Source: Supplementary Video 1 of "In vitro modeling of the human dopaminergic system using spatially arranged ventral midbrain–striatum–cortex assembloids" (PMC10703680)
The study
The authors fuse human stem cell-derived ventral midbrain, striatal and cortical organoids in a line (assembloids called MISCOs) to study the human dopaminergic system. In one application they inject ventral midbrain progenitors, of the kind developed for Parkinson's disease cell therapy, as a graft.

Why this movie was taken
About 40,000 progenitors were injected into the ventral midbrain part of a MISCO, and the forebrain tissue was then imaged live. The grafted cells come from a TH-Cre reporter line with lentiviral labelling, so that TH-positive (dopaminergic) cells carry GFP; host tissue is not labelled by this. There is one greyscale panel, presumably GFP, with bright structures on a dark background. The printed clock runs from 0.0 to 239.5 min over 480 frames, about 0.5 min per frame. No drug treatment is mentioned. The scale, the time since injection and the growth direction relative to the graft are not given for the file.

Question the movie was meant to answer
How do labelled axons from the grafted cells behave in the forebrain tissue over about four hours, individually and in relation to one another?

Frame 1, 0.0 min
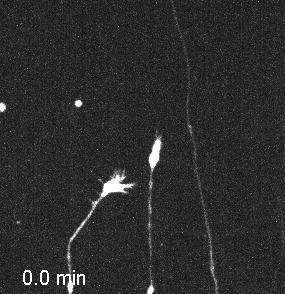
Human dopaminergic neurons, matured from progenitors grafted into the ventral midbrain part, are sending GFP-filled axons through forebrain tissue, whose own cells stay dark because only TH-Cre graft cells carry the label. Each axon is led by a growth cone. In other neurons, actin polymerises at the cone's edge to push out filopodia and lamellipodia, adhesions grip the surroundings, and microtubules advance behind to consolidate new shaft, while cargo arrives from the distant soma. The movie asks whether these axons advance, pause, turn or retract, and whether they respond to one another.

Two axons end here in growth cones in different states. One has a broad cone with several finger-like filopodia fanned across a wide angle, and its shaft bends sharply behind it, recording an earlier turn; this shape often goes with slowing and sampling of cues. Its neighbour has a slim, tapered cone with a short faint tip and a fairly straight shaft, a form typical of steady extension. A third, dimmer axon crosses the whole field, so its tip has probably already passed. Bright swellings on the two shorter shafts, farther back, could be cargo-filled varicosities or the cones of following axons; motion should decide.

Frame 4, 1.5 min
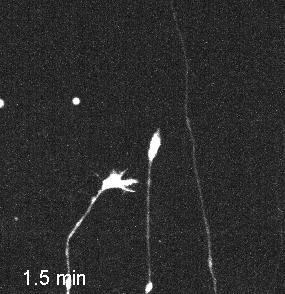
The broad growth cone is redistributing its protrusions toward the neighbouring axon. Its two fingers on that side lengthen within 1.5 min, the lower one growing from a short stub into a distinct spike, and the gap to the neighbour's shaft narrows by roughly a third without visible contact. The filopodia facing forward flicker and shorten slightly. The shaft's bend stays fixed, but the cone's rear creeps forward by about a sixth of a cone length, so edge exploration is accompanied by some true axon elongation. Actin polymerisation at the finger tips, locally outpacing retrograde flow, probably drives the probing; attraction to the neighbour is possible, but random sampling would look the same over so short a time.

The slim cone reshapes its tip from blunt to pointed while it advances. Beyond the shared drift of the whole field, its tip, centre and rear all move ahead by about a sixth of its length, which fits the steady extension its tapered form suggested. Probably its contents move forward as the rear narrows into new shaft. The swellings farther back show no clear independent travel, so their identity stays open.

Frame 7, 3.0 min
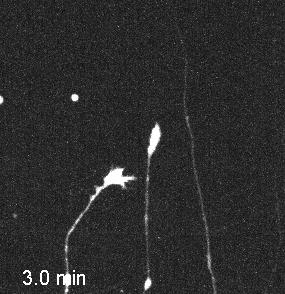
The broad growth cone is withdrawing part of its reach toward its neighbour. The lower side finger, newly grown at the last note, shrinks back to a short spike within about a minute, and the upper one thins but holds its length, so the gap to the neighbour's shaft stays open. Growth followed by loss without visible contact favours trial-and-error sampling over steady attraction; probably tip polymerisation slowed while retrograde flow continued. Meanwhile the cone's forward side fills in, its separate spikes merging into a blunter edge, as if actin were spreading a lamellipodial veil between filopodia. Its rear creeps forward and leaves a small new bump on the shaft behind, perhaps cone membrane being consolidated into axon.

The slim cone keeps advancing, a little more slowly than before: tip and rear both move ahead beyond the field's shared drift, its centre by about a tenth of the cone's length, fitting continued extension. The swelling on its shaft only follows the drift, which weakens the idea of a following cone.

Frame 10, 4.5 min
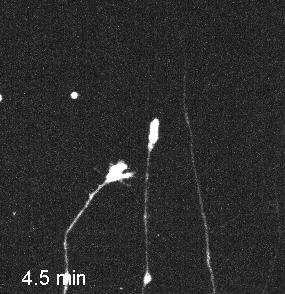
The broad growth cone is moving from edge sampling to real advance: beyond the field's drift, its rear and front both move forward, while the shaft behind narrows and a nearby bump flattens. This fits microtubules and cytoplasm entering the cone and the vacated membrane contracting into new axon. The cone still samples to either side. A thin, curved filopodium shoots toward the neighbour within 30 seconds, roughly where the earlier one withdrew, then fades and shortens, and a fine new one appears on the opposite flank. The gap to the neighbour's shaft hardly changes, so attraction still has no support.

The slim cone briefly raises a side spike, then resorbs it and ends blunter. Tip and rear gain about the same ground, roughly a tenth of the cone's length, so it moves ahead without changing length: protrusion in front and consolidation behind are still in step.

The swelling farther back on that shaft now outpaces the drift steadily, revising my last note: it could be a following cone or a moving packet of cargo.

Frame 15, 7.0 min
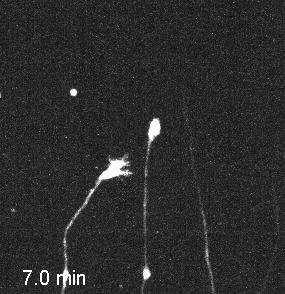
Both growth cones are now reorganising more than advancing. The slim cone compacts: its rear moves forward while its tip, corrected for the field's drift, stalls or slips back slightly, so the cone becomes about a quarter shorter and visibly broader. Its trailing part has narrowed into shaft and its contents have probably been squeezed into the head, a pause in tip growth despite continued consolidation behind.

The broad cone's advance at the last note did not last. Its rear now tapers back along the shaft and its leading edge gains no clear ground. The long side filopodia disappear within about 30 seconds, and from about 6 min several short spikes sprout forward, consistent with actin bundles replacing a smoother veil. The gap to the neighbour hardly changes, so attraction remains unsupported.

The swelling behind the slim cone keeps creeping forward, still either a following cone or cargo. The third axon fades distally but keeps its course, more likely leaving focus than retracting.

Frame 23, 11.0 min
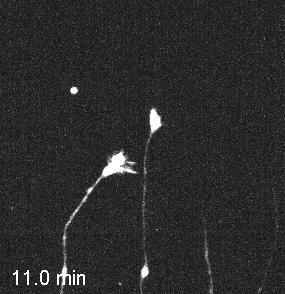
The slim growth cone resumes its advance through the classic sequence of protrusion, filling and consolidation. After skewing to one side, it raises a fine forward filopodium around 9.0 min, and by 11.0 min the cone body has filled that space and become pointed again. Tip and rear both gain about a third of a cone length beyond the drift, mostly after 9.5 min, so the compaction I described was a pause. Probably actin led and microtubules and cytoplasm followed.

The broad cone keeps sampling while its rear moves slightly ahead, leaving a clearer varicosity on the shaft. Its lower side finger lengthens abruptly between 8.5 and 9.0 min and then persists for two minutes, roughly halving the gap to the neighbour without visible contact. This outlasts earlier probes and suggests better adhesion, but does not yet prove attraction.

The swelling behind the slim cone now only follows the drift. The third axon's distal half vanishes while a fourth sharpens, further supporting a focus change rather than retraction.

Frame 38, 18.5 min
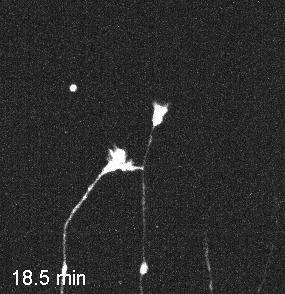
The broad growth cone has now apparently caught its neighbour's shaft. Its side finger all but reaches the shaft at 12.5 min, shortens around 13.5 min, then joins it by 14.0 min and remains joined through 18.5 min, ending as a taut, thin process from a thickened base. The shaft forms a shallow corner at the meeting point, which suggests real adhesion under tension rather than overlap in depth. Cell-adhesion molecules probably couple the finger to the neighbour's membrane, letting actin retrograde flow pull on it. The rest of the cone keeps ruffling with little forward gain, and the bend behind it rounds off, perhaps as its shaft tightens. Persistence favours selective stabilisation, though a random probe could have made first contact.

The slim cone meanwhile widens from a point into a forked front. It extends a spike away from the broad cone around 15–16 min, and its body shifts that way while gaining only modest forward ground. Its distal shaft straightens, perhaps pulled between cone and contact. Whether contact prompted this turn is unclear: the front was already broadening at 13.5 min, before the lasting contact, although a brief touch at 12.5 min cannot be excluded.

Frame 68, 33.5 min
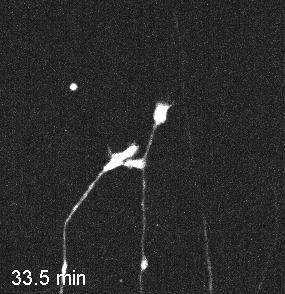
The broad growth cone is turning its contact with the neighbour into a committed attachment. The thin process that first caught the shaft thickens steadily, becoming a stout arm by 26 min with a broad foot on the shaft by 31 min. This probably means that adhesion stabilised actin there and let cytoplasm, perhaps microtubules, enter. From about 28.5 min the cone body also reshapes. Its forward spikes dwindle to one fine filopodium, while a second thick lobe extends obliquely toward the neighbour's distal shaft. Growth therefore becomes concentrated on that side, which strengthens the case for contact-guided steering and could precede following or branching along the shaft. The shaft keeps its corner at the contact, consistent with tension.

The slim cone makes no net headway. It forks widely by 26 min, then resorbs both prongs and rounds up. Contact could be holding it back, but it has paused before.

The swelling behind it creeps forward again. A faint distal line reappears along the third axon's earlier course, supporting focus loss over retraction.

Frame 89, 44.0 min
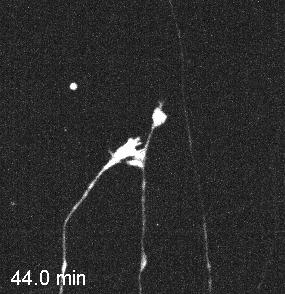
The broad growth cone is spreading its grip along the neighbouring axon toward that axon's tip. By 37 min a second bridge has formed just distal to the first arm, and a sheet of cone partly fills the space between them. By 44 min the contact covers a longer stretch of shaft, whose corner has shifted distally. Meanwhile the original arm thins where it leaves the cone body and ends as a tapered foot still held on the shaft, apparently cut off or nearly so. New adhesions are probably forming ahead as older links lose cytoplasm and actin, an early step that could lead to following along the neighbour. Two fresh fingers at the front show that sampling continues.

The slim cone slips back slightly and rounds up, then raises a thin forward spike at 44 min. Tension from the contact could contribute, but a spontaneous pause would look similar.

The third axon is again visible along nearly its whole former course, so its earlier fading was focus loss rather than retraction.

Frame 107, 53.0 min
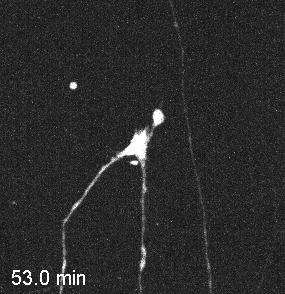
The broad growth cone is moving its body onto the neighbouring axon and reorienting along it toward that axon's tip. The second bridge and cone body fuse into one mass on the shaft by 45.5 min. From 47 min the ruffling front swings from crossing the shaft to running beside it, and by 53 min a faint veil closes most of the remaining gap, while the cone's rear narrows into curved new axon. Microtubules and cytoplasm are probably following the adhesions formed earlier, so this looks like the start of growth along the neighbour (fasciculation), though it has not yet travelled far.

The old arm's remnant shrinks after 50 min to a small oval that has lost visible connection to both cone and shaft. It may be a shed, membrane-bound fragment, or still be tethered by a strand too thin to see.

The slim cone smooths into a compact oval and loses nearly a third of its area, yet keeps a faint forward filopodium: stalled but still sampling. Its own shaft on the graft side of the contact brightens over the same minutes while the third axon does not, so cytoplasm is probably being redistributed within this axon, either withdrawn from the cone or arriving from behind. The swelling farther back stretches forward into two lobes, which favours shifting cargo or cytoplasm, though a following cone remains possible.

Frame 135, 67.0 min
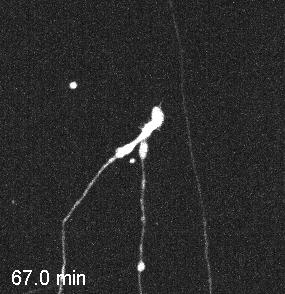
The broad growth cone has become a follower: it streams along the neighbouring axon and catches up with that axon's stalled cone. Its body stretches into a slim column with brief side spikes at 60 min, and by 64.5 min its front is indistinguishable from the slim cone. Since both carry GFP, touching and overlap look alike, and fusion need not be inferred. The neighbour's surface probably offers adhesion that the cone's actin can pull on, supporting fasciculation. The rear stays swollen while a waist forms ahead of it, so cytoplasm is not yet fully carried forward.

From 60 min an oval swelling separates from the cone's base on the neighbour's shaft. It may be an abandoned adhesive foot or cargo collecting in the neighbour's axon. The detached fragment rounds up in place, which favours shedding.

The slim cone hardly advances, keeping its fine forward filopodium. The two-lobed swelling farther back divides by about 56 min: its rear part condenses into a round bead and slips back, while its front part runs ahead along the shaft as a faint packet and then starts creeping back. Contents shuttling within one axon make a following cone less likely than a varicosity exchanging cytoplasm or cargo.

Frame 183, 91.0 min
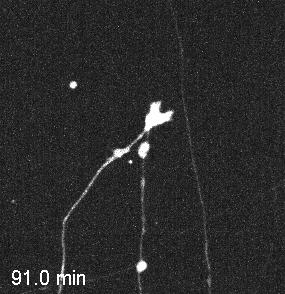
The follower is finishing its move: its cytoplasm drains forward and the stretched cone behind the front becomes true axon. The column ahead of its rear swelling thins from about 71 min to a fine shaft, while that swelling shrinks into an irregular varicosity, probably as membrane contracts around microtubules. The two axons now appear as separate thin lines meeting only at the shared head, so I overstated shaft fasciculation: persistent contact is mainly at the cones.

The paired cones build a second front. A side bulge at 71 min becomes a pointed lobe by 75 min, bears fine fingers at 87 min, and ends stout and angled forward, having narrowed the gap to the third axon without visible contact. The original front gains little ground. Each prong could belong to a different axon, or one cone may be forking; the shared GFP cannot tell.

The oval stays on the neighbour's shaft with a faint thread ahead, favouring a varicosity in that axon. Farther back on the same shaft, the small packet returns to the bead by about 82 min and the bead grows by roughly two thirds in area, so this stalled axon is probably collecting contents behind its tip. The detached fragment shrinks, consistent with shedding.

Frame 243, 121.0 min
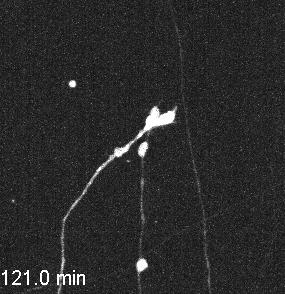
The paired cones are sorting into two unequal lobes, with growth concentrating in the one angled toward the third axon. That lobe thickens and gains a little ground, while the original front rounds up and slips back even after drift correction. By 111 min a cleft separates them. The side lobe now continues the line of the follower's shaft, while the rounded lobe lies above the faint thread of its neighbour. The simplest reading is therefore two cones, the follower crossing its stalled neighbour, so my "follower" label may have overstated tracking. A single forked cone remains possible.

The follower's shaft brightens and thickens just behind the head, probably as cytoplasm arrives to supply the growing lobe, though its varicosity persists. The lobe's spikes change repeatedly, one reaching toward the third axon at 96 min before withdrawing, so it is still sampling without visible contact. The neighbour's oval stays put but loses about a fifth of its area, while the bead farther back on the same shaft gains about a fifth, so that axon's contents are probably shifting toward the graft. The detached fragment dwindles to a faint smear, further supporting shedding.

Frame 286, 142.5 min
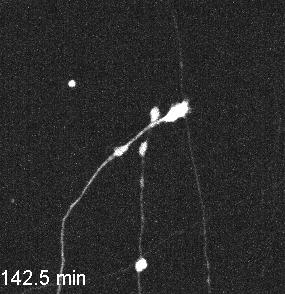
The follower's growth cone breaks away from its stalled neighbour and advances to the third axon. Until about 132 min its lobe mostly ruffles in place. By 139 min the cone has fanned out many short spikes while the tissue behind it narrows, and by 142.5 min cone and third axon overlap. Whether they touch or only cross in depth is unclear, because the third axon does not visibly bend. Actin-based spreading probably gained new grip ahead, then microtubules and cytoplasm moved in as the vacated cone contracted into axon.

That new shaft now runs continuously past the rounded lobe, which stays put as a compact oval. This strengthens the case for two cones, with the follower crossing its neighbour, although a shrinking side branch of the follower would look similar. The earlier contact therefore proved transient, a stop along the way rather than lasting fasciculation.

The neighbour's lower oval also stays in place but keeps shrinking, by about a quarter, and the thread linking it to the rounded lobe dims until it is barely detectable. A weak strand still seems to bridge them, so thinning is more likely than separation. The shed fragment is no longer visible.

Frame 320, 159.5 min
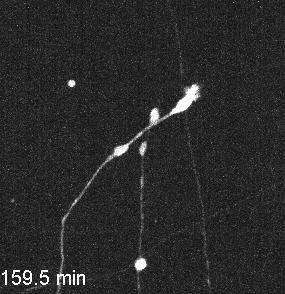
The follower's growth cone carries on across the third axon and begins turning to run more nearly alongside it, toward that axon's faint distal part. It first pushes a pointed front beyond the axon by about 151 min. It then forks, and the prong closer to the third axon's distal course lengthens through 156.5 min while the outer one is mostly resorbed by 159.5 min, leaving a blunt, fringed head angled the new way. Probably actin and adhesion were stabilised in one prong and cytoplasm followed. The third axon is neither bent nor gripped visibly, so a crossing at another depth is as likely as brief contact, and a shared cue could explain the turn.

The cone's rear also moves forward, leaving thin new axon. Farther back, the shaft straightens and sharpens at its old bend, as if pulled taut between the advancing cone and an anchored point.

The neighbour's rounded lobe and lower oval stay put, so that axon remains stalled. A trace of thread still seems to link them, which weakens the idea of separation.

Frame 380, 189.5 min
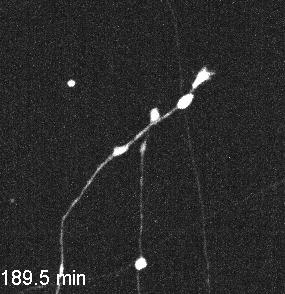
The follower's growth cone divides its contents between an advancing front and a swelling left where it crosses the third axon. From 164.5 min the front fans into changing prongs, while the former cone body rounds into a bulb that stays put. The front advances by roughly half the earlier cone's length. By 189.5 min it has become a compact wedge with short spikes, joined to the bulb by a narrow neck. Probably actin protrusions gained new grip, microtubules and cytoplasm entered, and the membrane between contracted into axon before the bulb could empty. The older varicosity farther back arose similarly, so pausing may leave such swellings behind.

The gap to the third axon's distal course widens, so my suggestion of running alongside it was wrong: the cone keeps a shallower turn but diverges.

The neighbour's rounded lobe remains stalled, while its lower oval shrinks and narrows, perhaps losing cytoplasm into its axon. A faint thread still links them. A bright swelling on the follower's proximal shaft at 189.5 min may be arriving cargo.

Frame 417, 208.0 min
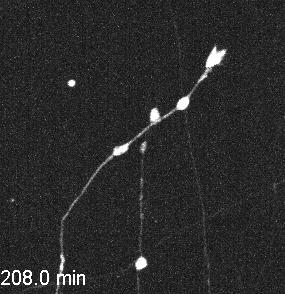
The follower's growth cone completes another cycle of advance, and this time it empties most of its old body into axon instead of leaving a second large bulb. The front pushes out and the cone elongates through about 195 min. A waist then forms, and by 202 min a broad head has separated from a thinning tail, which briefly bears small side spikes at 205 min. By 208 min the head has moved ahead by roughly a cone length and forked into two short prongs, so it is sampling again. Microtubules and cytoplasm probably entered the new front while actin and membrane behind it contracted.

The earlier bulb rounds and loses nearly a third of its area, so it is probably still draining slowly and may supply part of this growth, though it persists at the crossing. The swelling on the proximal shaft creeps forward and lengthens, favouring slowly moving cargo.

The neighbour's rounded lobe stays stalled. Its lower oval shortens, and the thread between them is no longer detectable at 208 min, reviving possible separation, although it has faded and reappeared before.

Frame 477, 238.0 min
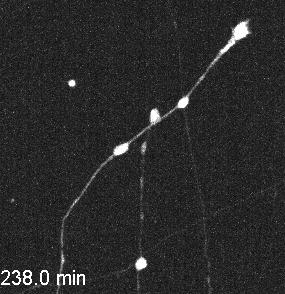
The follower's growth cone advances by somewhat more than a cone length, holding its straight course away from both other axons, then slows almost to a stop. The forked head of the last note resolves by 218 min into a leading lobe and a lagging rear lobe. The front moves fastest from about 218 to 231 min, while the rear lobe keeps a side spike until 228 min and then collapses into a tapering tail. Probably microtubules and cytoplasm filled the leading lobe while actin and membrane behind were resorbed, so this cycle again leaves no new bulb. The front then slows, and by 238 min the head is rounded, with short spikes, and has barely moved for about three minutes.

The crossing bulb loses more than another quarter of its area but persists, so it is still emptying. The proximal swelling moves forward until about 213 min, then holds its place and fades, which weakens my reading of steadily moving cargo; its contents may have dispersed.

The neighbour remains stalled, and a trace of thread perhaps returns, against separation. Sister axons in the same tissue thus behave differently, suggesting that each cone's own state matters alongside shared cues.

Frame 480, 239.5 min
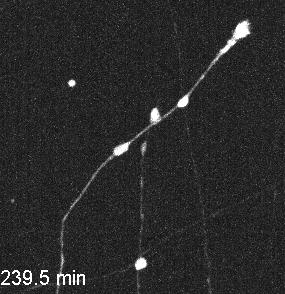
The follower's growth cone stays paused as the movie ends, so its cycle of fast advance and rest has stopped in the resting phase. Its head and tapering tail hold their places over 1.5 min, with any forward shift too small to separate from flicker, while its short spikes still change; one on the side sharpens at 239.0 min and is blunter 30 seconds later. Actin at the edge is thus probably still turning over without microtubules and cytoplasm moving in behind it, so the cone is sampling rather than collapsed.

The varicosities and crossing bulb remain where earlier pauses left them. The neighbour's rounded lobe is still stalled, and a faint strand runs from its lower oval toward the crossing, favouring a thinned axon over separation.

Over four hours, one axon therefore bent, contacted, crossed and outgrew its sisters, while its neighbour stalled. The movie shows contact to be transient, but cannot show whether it steered either axon.

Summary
Human dopaminergic neurons from the graft extend GFP-filled axons through unlabelled forebrain tissue. Each growth cone cycles through protrusion, filling and consolidation into shaft, probably by actin pushing ahead and microtubules and cytoplasm following. Two cones first sampled their surroundings, and the slim one advanced by about half its length until about 11 min. By 14 min a finger from the broad cone reached the slim cone's shaft. It thickened into an arm by 26 min, and the cone body moved onto the shaft by 45–53 min. The cones then overlapped from 64.5 min and separated into two lobes by 111–121 min. The broad cone left its neighbour by 139 min, crossed the third axon's course by 142.5–151 min and advanced in pulses, leaving varicosities behind. Its fastest late run was at about 218–231 min, and it ended paused. The slim axon made no net headway after contact; its cone shrank and rounded up while a bead farther back on its shaft more than doubled in area. The third axon kept its course, fading probably through focus.

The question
The movie answers this partly. Individual behaviour is clear: one axon alternates sampling, advance and rest, and turns (0, 53, 159.5, 239.5 min), while its neighbour advances briefly (0–11 min) and then stalls (53–239.5 min). Between axons, adhesion to the neighbour is well supported by the persistent process and cornered shaft at 14–44 min. It was transient, ending in crossing rather than lasting fasciculation (142.5–239.5 min). In mouse olfactory axons in culture, adhesion between shafts competes with tension in deciding whether axons zip together or part (PMC5478281); the same balance may act here, but the movie does not measure it. Contact with the third axon is uncertain, because overlap in depth looks the same and that axon does not bend. Shared GFP leaves the sorting of cones at 64.5–121 min an inference. One encounter cannot show that contact caused the turn or the stall.

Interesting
First, the advancing axon leaves swellings where its cone lingered: one near the first contact and one at the crossing, both lasting to the end. The first holds its size from about 90 min, while the crossing bulb loses about half its area between 189.5 and 239.5 min, so that one may be slowly emptying cone. They could also be future release sites. I am confident they form there, but not about their function. Imaging vesicle, mitochondrial and microtubule markers would test this.

Second, a piece of the contact arm appears to detach at 44–53 min, then shrinks and vanishes by about 131 min. It could be shed membrane cleared by host cells; I am moderately sure of shedding, unsure of clearance. A membrane dye, labelled microglia or astrocytes (if present) and correlative electron microscopy would help.

Third, the contacted axon stalls while its contents appear to shift back toward the graft: its cone loses area from about 43 min, its distal oval shrinks and its thread thins, yet its proximal bead grows between about 57 and 131 min. This could mean contact inhibition, blocked transport, early degeneration or light damage; my confidence in any cause is low. Two-colour grafts, many encounters compared with uncontacted axons, transport and calcium imaging, and lower light doses would separate these.

